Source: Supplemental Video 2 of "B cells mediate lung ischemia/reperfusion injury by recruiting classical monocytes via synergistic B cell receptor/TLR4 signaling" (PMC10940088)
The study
The authors use mouse left-lung hilar clamping and left-lung transplantation, plus human transplant samples, to test whether B cells play a role in injury when blood flow returns to a lung after ischemia.

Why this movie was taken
It is one of two intravital two-photon movies examining B cells in a living transplanted lung. A wild-type B6 mouse received a syngeneic B6 left lung after 30 min of warm ischemia. About 3 million splenic B cells from β-actin-GFP mice (green) were injected i.v. into the recipient. Imaging was about 1 h after reperfusion, through a window in the left chest. Dextran-rhodamine B given i.v. labels blood vessels (red). The blue-violet signal is not explained in the paper. Single panel, 3D volume view with a grid; the yellow line is an added annotation. 18 frames; printed clock 0:00:00 to 0:05:32.586, so about 20 s per frame if evenly spaced. Printed scale bar 10 µm.

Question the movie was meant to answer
Where are the B cells relative to the labelled vessels, and how do their positions change over time?

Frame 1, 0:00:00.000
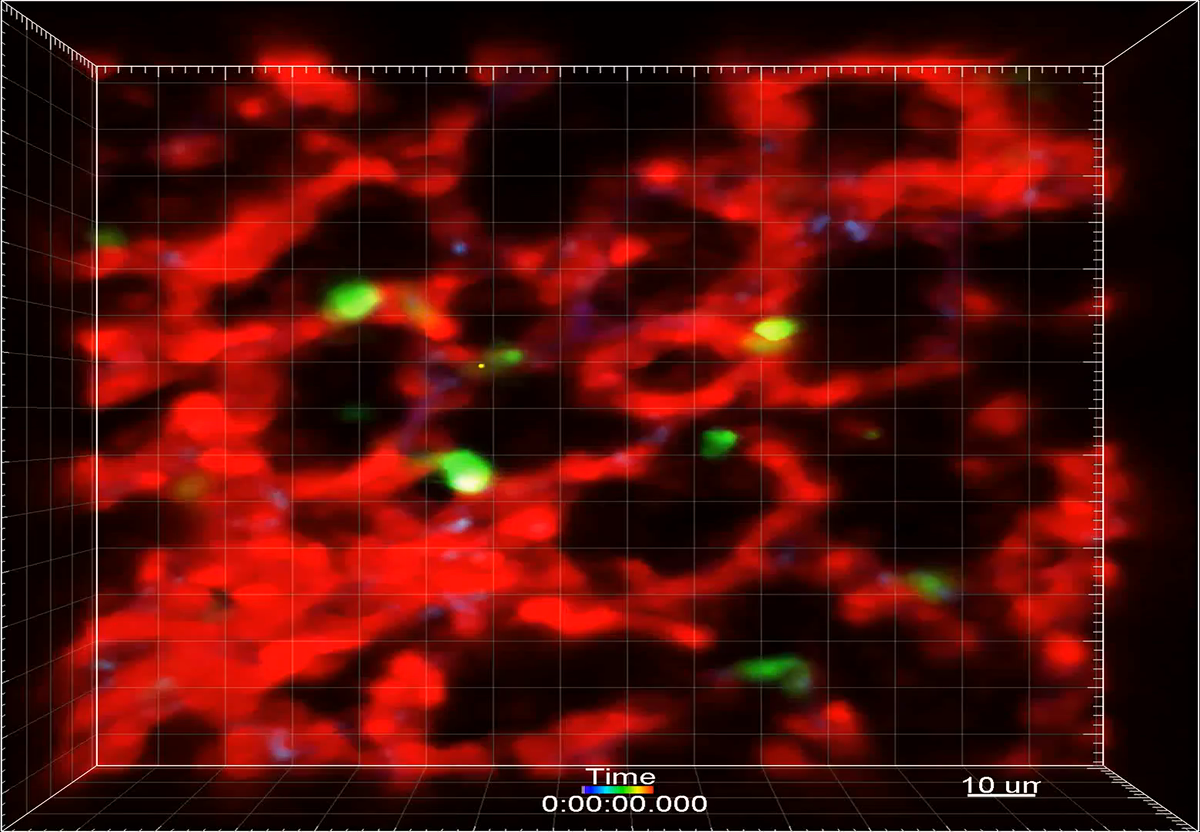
This is the alveolar wall of a living transplanted lung about an hour after reperfusion. Dextran-rhodamine fills the plasma of a capillary mesh wrapped around dextran-free spaces, mostly about 20-35 µm across by the 10 µm grid (the display is stretched sideways), that are probably mostly alveolar airspaces. Gas normally crosses the thin endothelial-epithelial barrier between the two. Lung capillaries are 2-15 µm wide in other work (PMC7683517), so white cells often deform or pause there even in healthy lung. Ischemia and reperfusion can activate endothelium, release chemokines and loosen the barrier, favouring retention and exit. The injected GFP B cells test whether such cells merely pass through, lodge in the vessels or enter the tissue.

Eight GFP-positive bodies are already in the graft. The brightest are rounded, about 8-10 µm wide, and lie on or against capillary segments bordering airspaces; one overlaps dextran strongly, consistent with a cell inside a vessel. Others, including an elongated one, lie where little dextran is visible, so they may be outside vessels or in poorly perfused capillaries; overlap in this volume view cannot settle it. The dextran-free spaces show no obvious flooding with tracer, so gross plasma leak is not evident here. The unexplained third signal, partly along septa, might be collagen. One frame cannot show whether any cell is moving.

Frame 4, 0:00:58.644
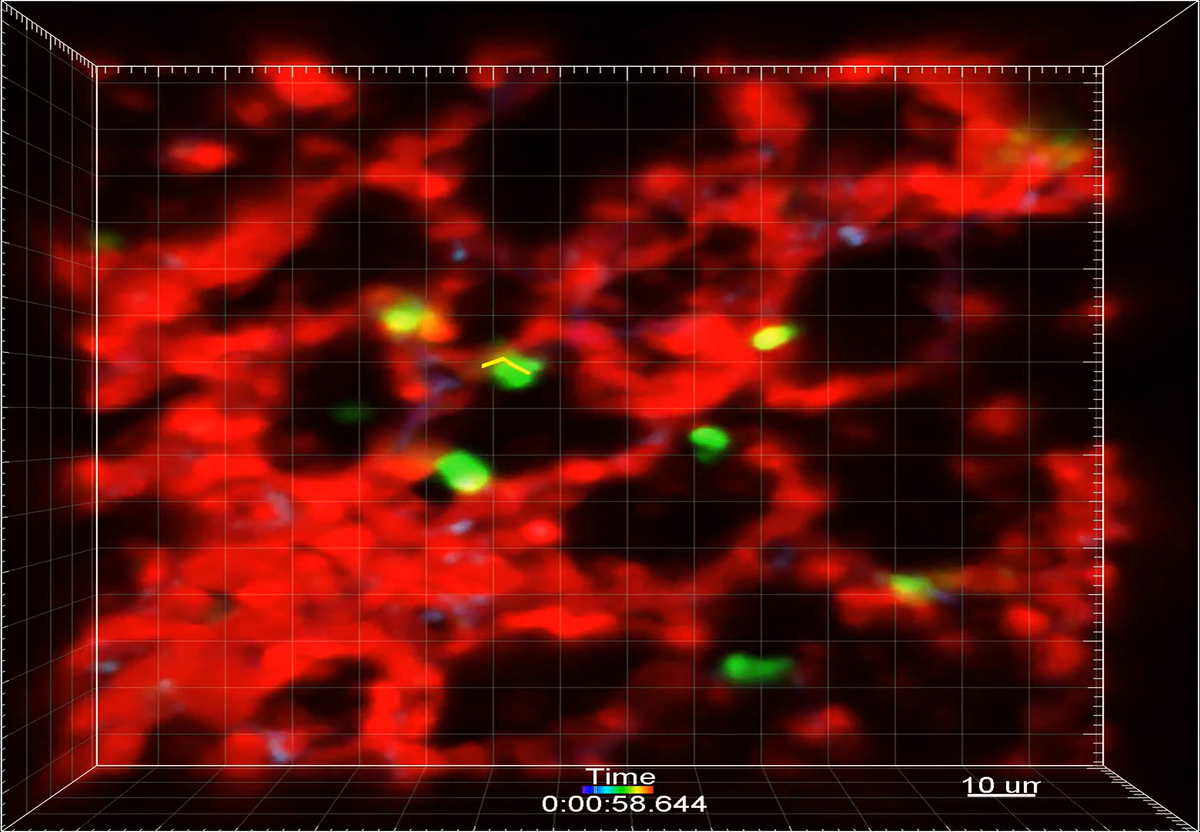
The B cells are behaving differently from one another: some stay lodged while others shift in steps along the alveolar wall. The bright cell on the upper-left septum holds for about 20 s, then moves roughly 8 µm within one sampling interval and pauses over a dextran-filled segment, where it meets a smaller, dim GFP body. Nearby cells barely move, so tissue drift cannot explain that jump. At about 24 µm/min it is faster than B-cell crawling in lymph nodes (means of about 6-8 µm/min; PMC8534096, PMC9627044) and far slower than free flow, so blood pressure probably pushed a snagged cell to the next constriction.

The tracked cell mainly comes into view: its GFP signal rises several-fold and it becomes a rounded body about 9 µm across beside a dextran-poor space. Its drawn path is about 8 µm long, but the body's centre shifts only about 3 µm. A change in depth or slow crawling would fit; exit from a vessel is not shown.

In the last 20 s, a dextran-free gap in the central mesh fills with tracer, and so does a strand just above the tracked cell, while the airspaces stay dark. Abrupt refilling of closed capillaries is a likely cause, though leak or a depth shift is possible. The elongated cell keeps its length while its GFP concentrates at one end, and diffuse GFP appears over a vessel-rich area, its fate still open.

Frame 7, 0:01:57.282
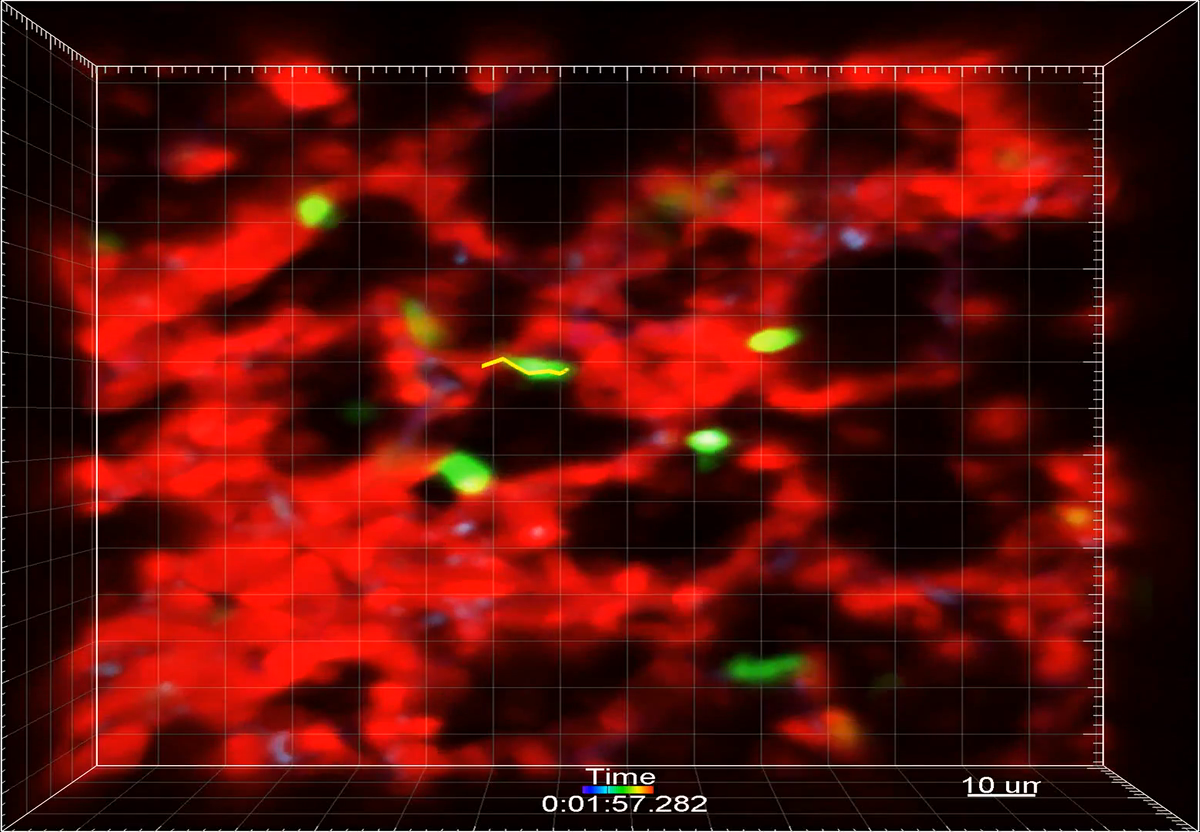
The graft now shows two kinds of B-cell behaviour: abrupt relocation or loss in perfused septa, and slow shape change in retained cells. The tracked cell flattens from a rounded body into a strip about 9 µm long, its front nearing a dextran-filled segment. Its path grows by about 5 µm in shrinking steps of 3, 1.5 and 1 µm, while the body's centre shifts about 3 µm, so it is slowing gradually. Active crawling or squeezing into a narrow, poorly perfused capillary could explain this; exit from the vessel is still not shown. The elongated cell lengthens slightly without leaving its site, while three others stay anchored, probably by adhesion or tight fit.

The bright body on the upper-left septum is gone by 1:18, leaving the dimmer one it had joined. Another B cell then lodges about 27 µm away, faint at 1:18 and bright by 1:37; the two cannot be confidently matched. At the lower right, a cell held since the start leaves its septum within 20 s, and a compact cell appears about 15 µm farther along the same septum, then is gone in the next sample. This is probably one cell released, briefly caught and carried on. The diffuse GFP over the vessel-rich area mostly fades, which favours transit there.

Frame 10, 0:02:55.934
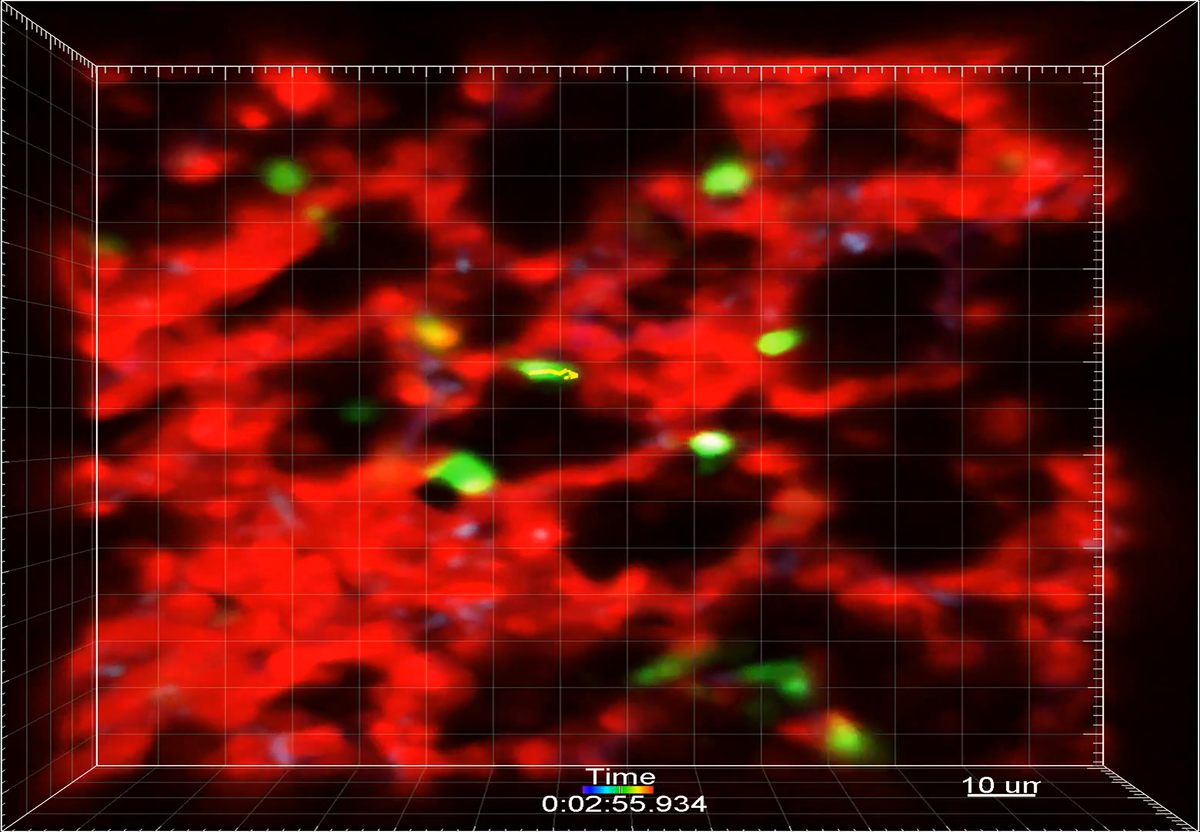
More B cells are lodged than a minute ago, about ten clear bodies against seven, although several sites still turn over. One cell appears on a dextran-filled septum at the upper right within a single 20 s sample, about 9 µm from the earlier diffuse GFP, then stays for about 40 s. Its abrupt arrival suggests delivery by blood followed by arrest, through adhesion or tight fit.

The tracked cell has practically stalled: it advances only 1-2 µm and stays flattened against the capillary edge, as expected of a wedged or firmly attached cell. Three neighbours also hold their places. A smaller cell nearby rounds up, shifts about 2-3 µm and overlaps dextran more, favouring an intravascular position, though depth remains uncertain. The cell that lodged on the upper-left septum holds until 2:36, then a body appears about 9 µm away with only a weak remnant behind, so its arrest is giving way.

Near the elongated cell, another body appears rounded, then stretches within 20 s, while the elongated cell bends. Just below them, GFP over a dextran-filled spot strengthens into a bright body, probably a cell lodged in a small vessel. Crawling or squeezing through poorly perfused capillaries could explain the shape changes; exit into tissue is not shown.

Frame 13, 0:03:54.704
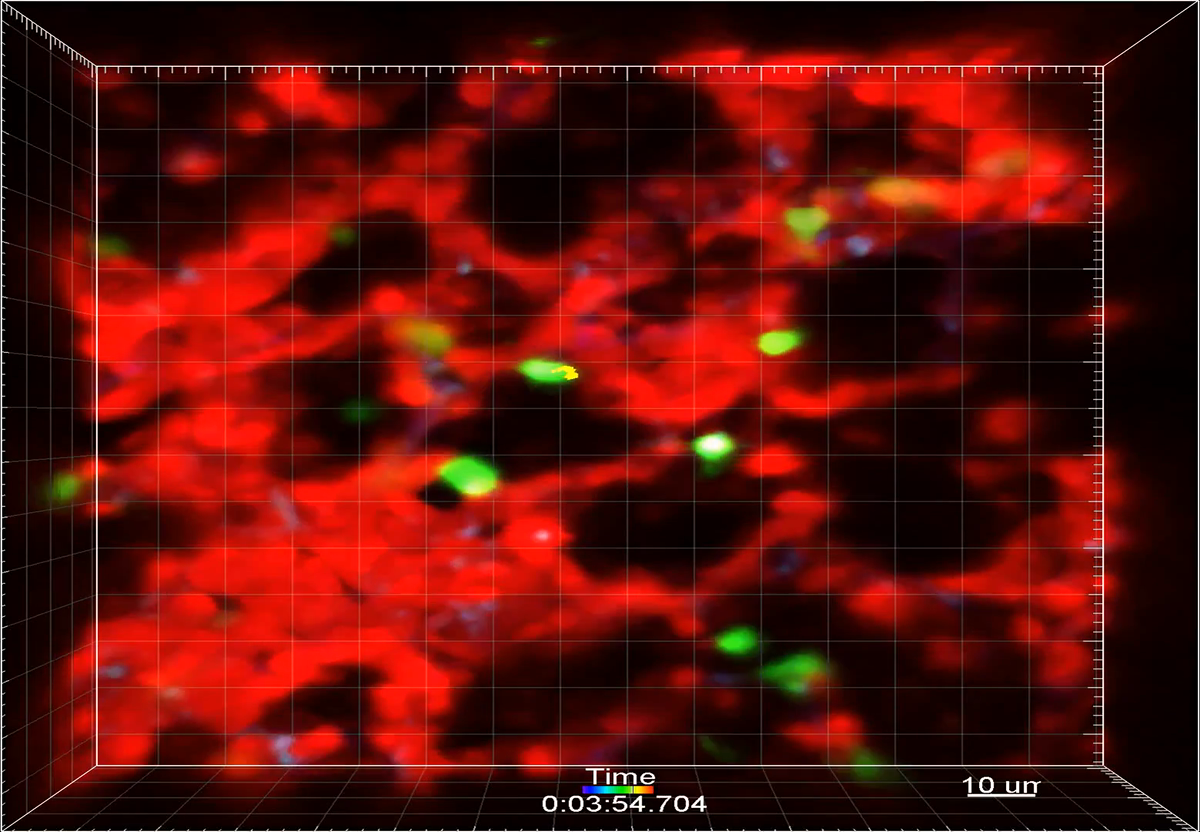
The graft is holding a stable core of B cells while others pass through in stop-and-go fashion. The tracked cell now makes no net advance: its recent path collapses into a tight cluster at its front, and its body thickens slightly against the capillary edge. Arrest by adhesion or tight fit now explains it better than crawling. Three bright neighbours also stay put, though the largest draws in its pointed side and becomes rounder.

Turnover is faster elsewhere, and the number of clear bodies falls back to about eight. The cell on the upper-right septum leaves within 20 s; a faint body about 11 µm away may be the same cell, and it too is gone by 3:35. The upper-left cell also disappears, and a cell by the right-hand airspace lodges for two samples and goes. Three bodies then line up along the dextran-rich upper-right septum, about 15 µm apart, either several cells in one stream or one fast cell caught more than once during a scan. Flow probably delivers and dislodges these cells.

Near the elongated cell, the stretched body is replaced within 20 s by a compact one about 13 µm away, which then stays; it may be the same cell released from a constriction. Below it, the body that overlapped dextran breaks up: its GFP leaves the dextran-filled spot and dim GFP settles about 5 µm away, where little dextran shows. That could be exit, or passage into a poorly perfused or differently deep segment.

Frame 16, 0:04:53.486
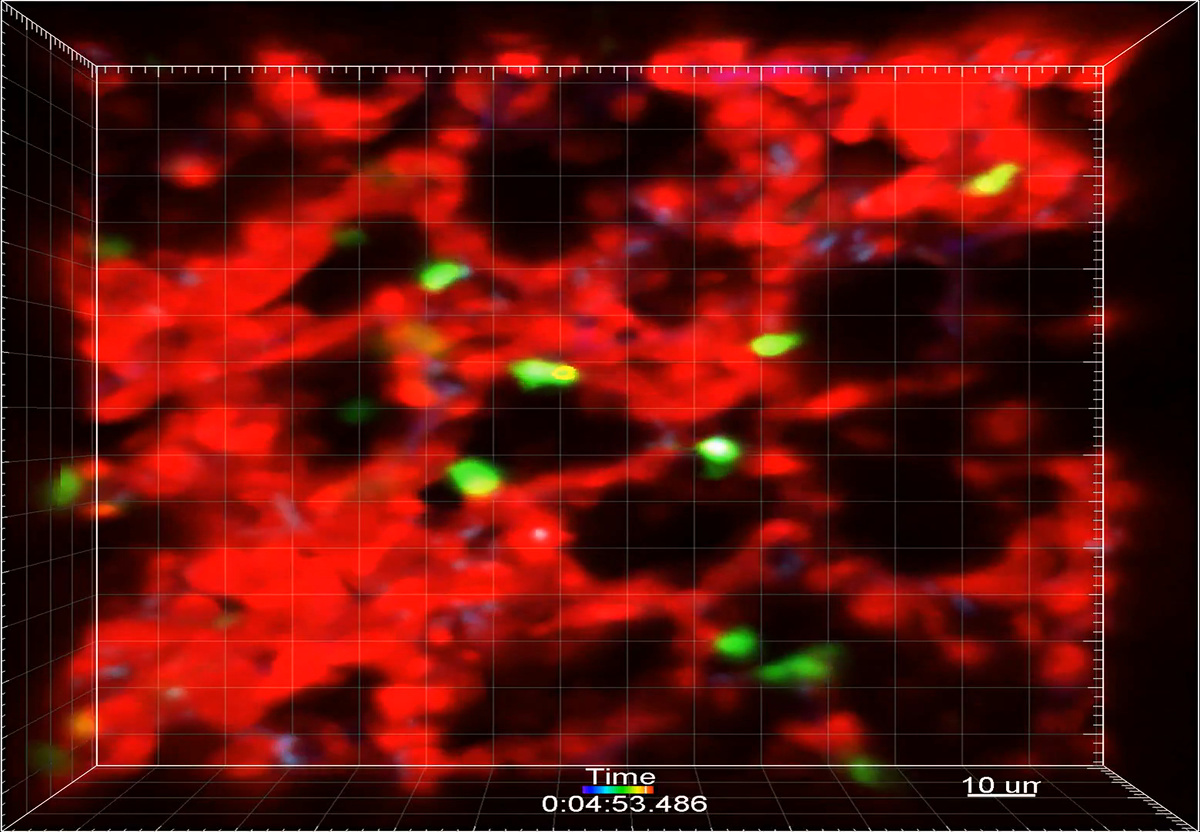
Blood flow keeps exchanging B cells in well-perfused septa, while the core population holds its attachments. Two GFP-positive bodies over the dextran-rich upper-right septum vanish within 20 s although the capillary pattern around them barely changes, so flow probably carried them off. Farther along that septum, a faint signal fades, returns as a small body, then becomes a bright, elongated cell overlapping dextran. Arrival and temporary lodging in a capillary would explain this. In the last 20 s, however, tracer spreads across much of the dextran-free space beside that septum. New perfusion, leak or tissue moving in depth could do this, so GFP changes in this corner now need more caution.

On the upper-left septum, diffuse GFP appears in one sample and is replaced in the next by a compact cell about 19 µm away. This may be one cell moving in a jump, but its identity is uncertain.

The tracked cell makes no net advance; its path closes into a loop about 3 µm wide as its body broadens slightly, consistent with an attached cell. Its bright neighbours shift by about 1 µm at most, part of it drift shared with the tissue. The largest of them becomes smaller and rounder in outline, and the elongated cell slims in place. Clear exit into tissue is still not shown.

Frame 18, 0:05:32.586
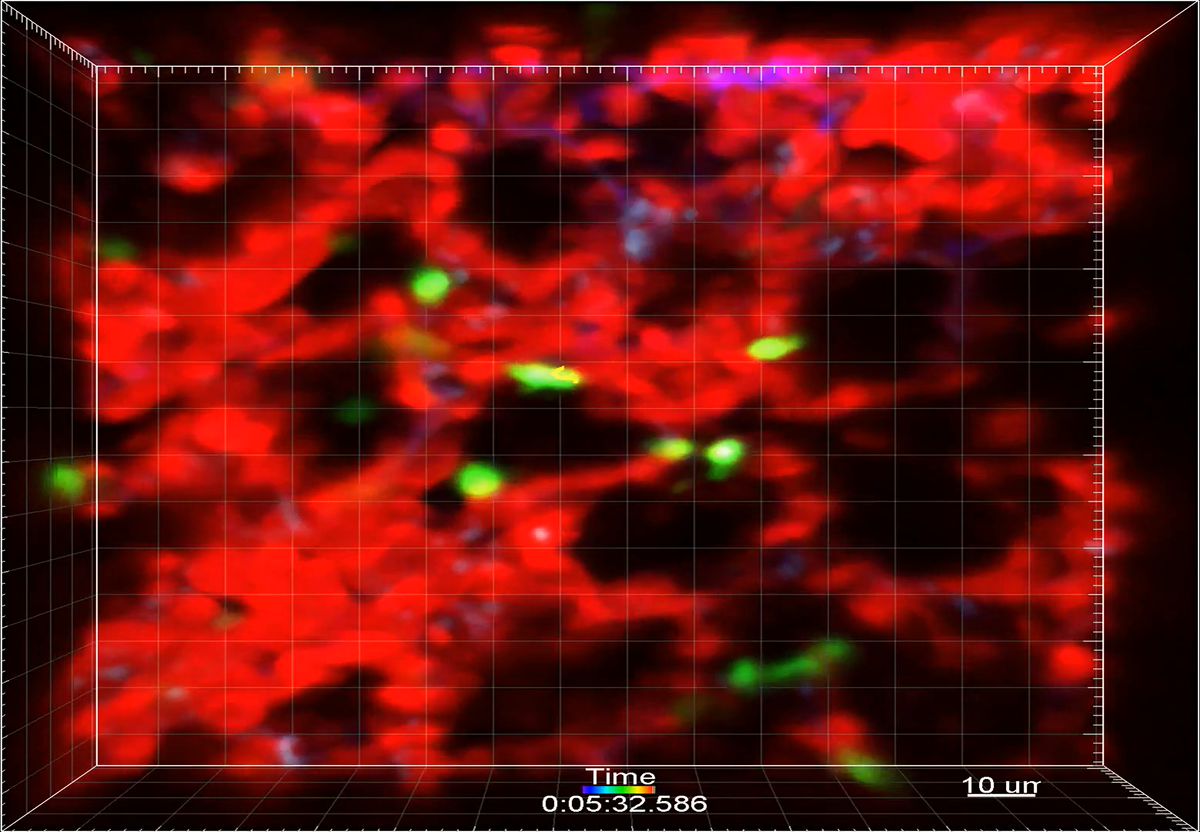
B cells are still being exchanged through perfused capillaries while the retained group holds. The elongated cell on the upper-right septum vanishes within 20 s, so its lodging was brief and flow probably carried it off. Tracer keeps spreading in that corner and the third signal rises sharply beside it, however, so some tissue is probably shifting in depth and the cell could have left the imaged volume. Beside the brightest retained cell, a faint GFP signal appears and then becomes a compact body about 8 µm away, at the end of a narrow dextran-filled segment between airspaces. A newly lodged cell is likeliest, perhaps caught at a narrowing.

The compact cell on the upper-left septum stays for the whole interval, rounding up and shifting 2-3 µm, so this recent arrival has lasted at least 40 s. The compact cell near the elongated one holds for 20 s, then moves about 6 µm to meet its end, so it was held only temporarily. Crawling or a slip along a shared, poorly perfused capillary could explain this.

The tracked cell flattens slightly without net advance. Six of the eight bodies seen at the start are still near their original sites after five and a half minutes, most on or beside capillaries, while others passed; exit into tissue or airspace is never clearly shown.

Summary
Some alveolar capillaries are narrower than a lymphocyte, so flow, adhesion and tight fit together determine how long a B cell stays. About an hour after reperfusion, the graft already holds eight GFP-positive bodies, mostly on or beside dextran-filled capillaries around probable airspaces (0:00). Six of them, including three bright cells, the tracked cell and the elongated cell, are still near their starting sites at 5:32, apart from shape changes, small shifts and about 2 µm of drift shared with the tissue. The largest loses about a third of its visible area between 2:56 and 5:32 as it rounds up.

The tracked cell brightens, flattens at a capillary edge and stalls by roughly 2:56. Its drawn path is about 14 µm long, but the body's centre shifts only 6-7 µm. It may have crawled or squeezed into place before adhering or wedging.

Other B cells come and go within one or a few 20 s samples: on the upper-left septum and at the lower right by 1:18, by the right-hand airspace between 2:56 and 3:54, and on the upper-right septum from 2:17 on. Clear bodies number about seven to ten from 0:58 onward with no steady rise, so turnover is clearer than net accumulation. Blood probably delivers and dislodges them. Dextran distribution on the upper right changes markedly after 4:33, so late turnover there could reflect tissue moving in depth.

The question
The movie answers this partly. Most B cells lie on or against labelled capillaries, and some overlap dextran strongly, consistent with an intravascular position (0:00, 2:56, 4:53). The elongated cell and its neighbour occupy a dextran-poor region, which could be tissue or poorly perfused capillary.

Positions change in two ways: a core stays for the whole 5.5 minutes, while other cells appear or disappear between samples. The tracked cell passes from slow movement to arrest (0:00 to 2:56, no net advance by 5:32). The movie's legend presents it as extravasating. Its elongation along a vessel edge is compatible with that, but it moves toward dextran and overlaps it more with time, partly because a strand beside it fills at 0:58, and no crossing is resolved. A body below the elongated cell leaves a dextran-filled spot between 2:56 and 3:35 and is the other candidate. In other tissues a neutrophil takes about 6 minutes to cross a venule wall (PMC7683517), about as long as this recording. No exit into tissue or airspace is clearly shown. Overlap in a projected volume cannot prove a cell is inside a vessel, and without a control lung the movie cannot link retention to reperfusion injury.

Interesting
1. Retained and transient B cells share the same small capillary field. They may differ in adhesion, activation or stiffness, or simply meet different constrictions. I am confident of the different dwell times, but not the cause. Longer, faster imaging with integrin or chemokine-receptor blockade, and inert cell-sized beads, could separate adhesion from trapping.

2. A dextran-free gap in the central mesh fills between 0:39 and 0:58 and stays filled, together with a strand beside the tracked cell, while neighbouring airspaces stay dark. That abrupt, local filling looks like capillary recruitment more than leak, though a depth shift is not excluded. A second space on the upper right fills from 4:33 to 5:32; new third-channel signal nearby favours some tissue shift there. Adding an endothelial label and a larger tracer, with drift correction, would test this.

3. A dextran-free pocket about 6 µm wide persists beside the largest retained cell from 0:00 to 5:32. It could be an unlabelled leukocyte held alongside the B cell, or only a corner of airspace; my confidence is low. Labelling neutrophils, monocytes and platelets, then viewing optical sections, would distinguish these.

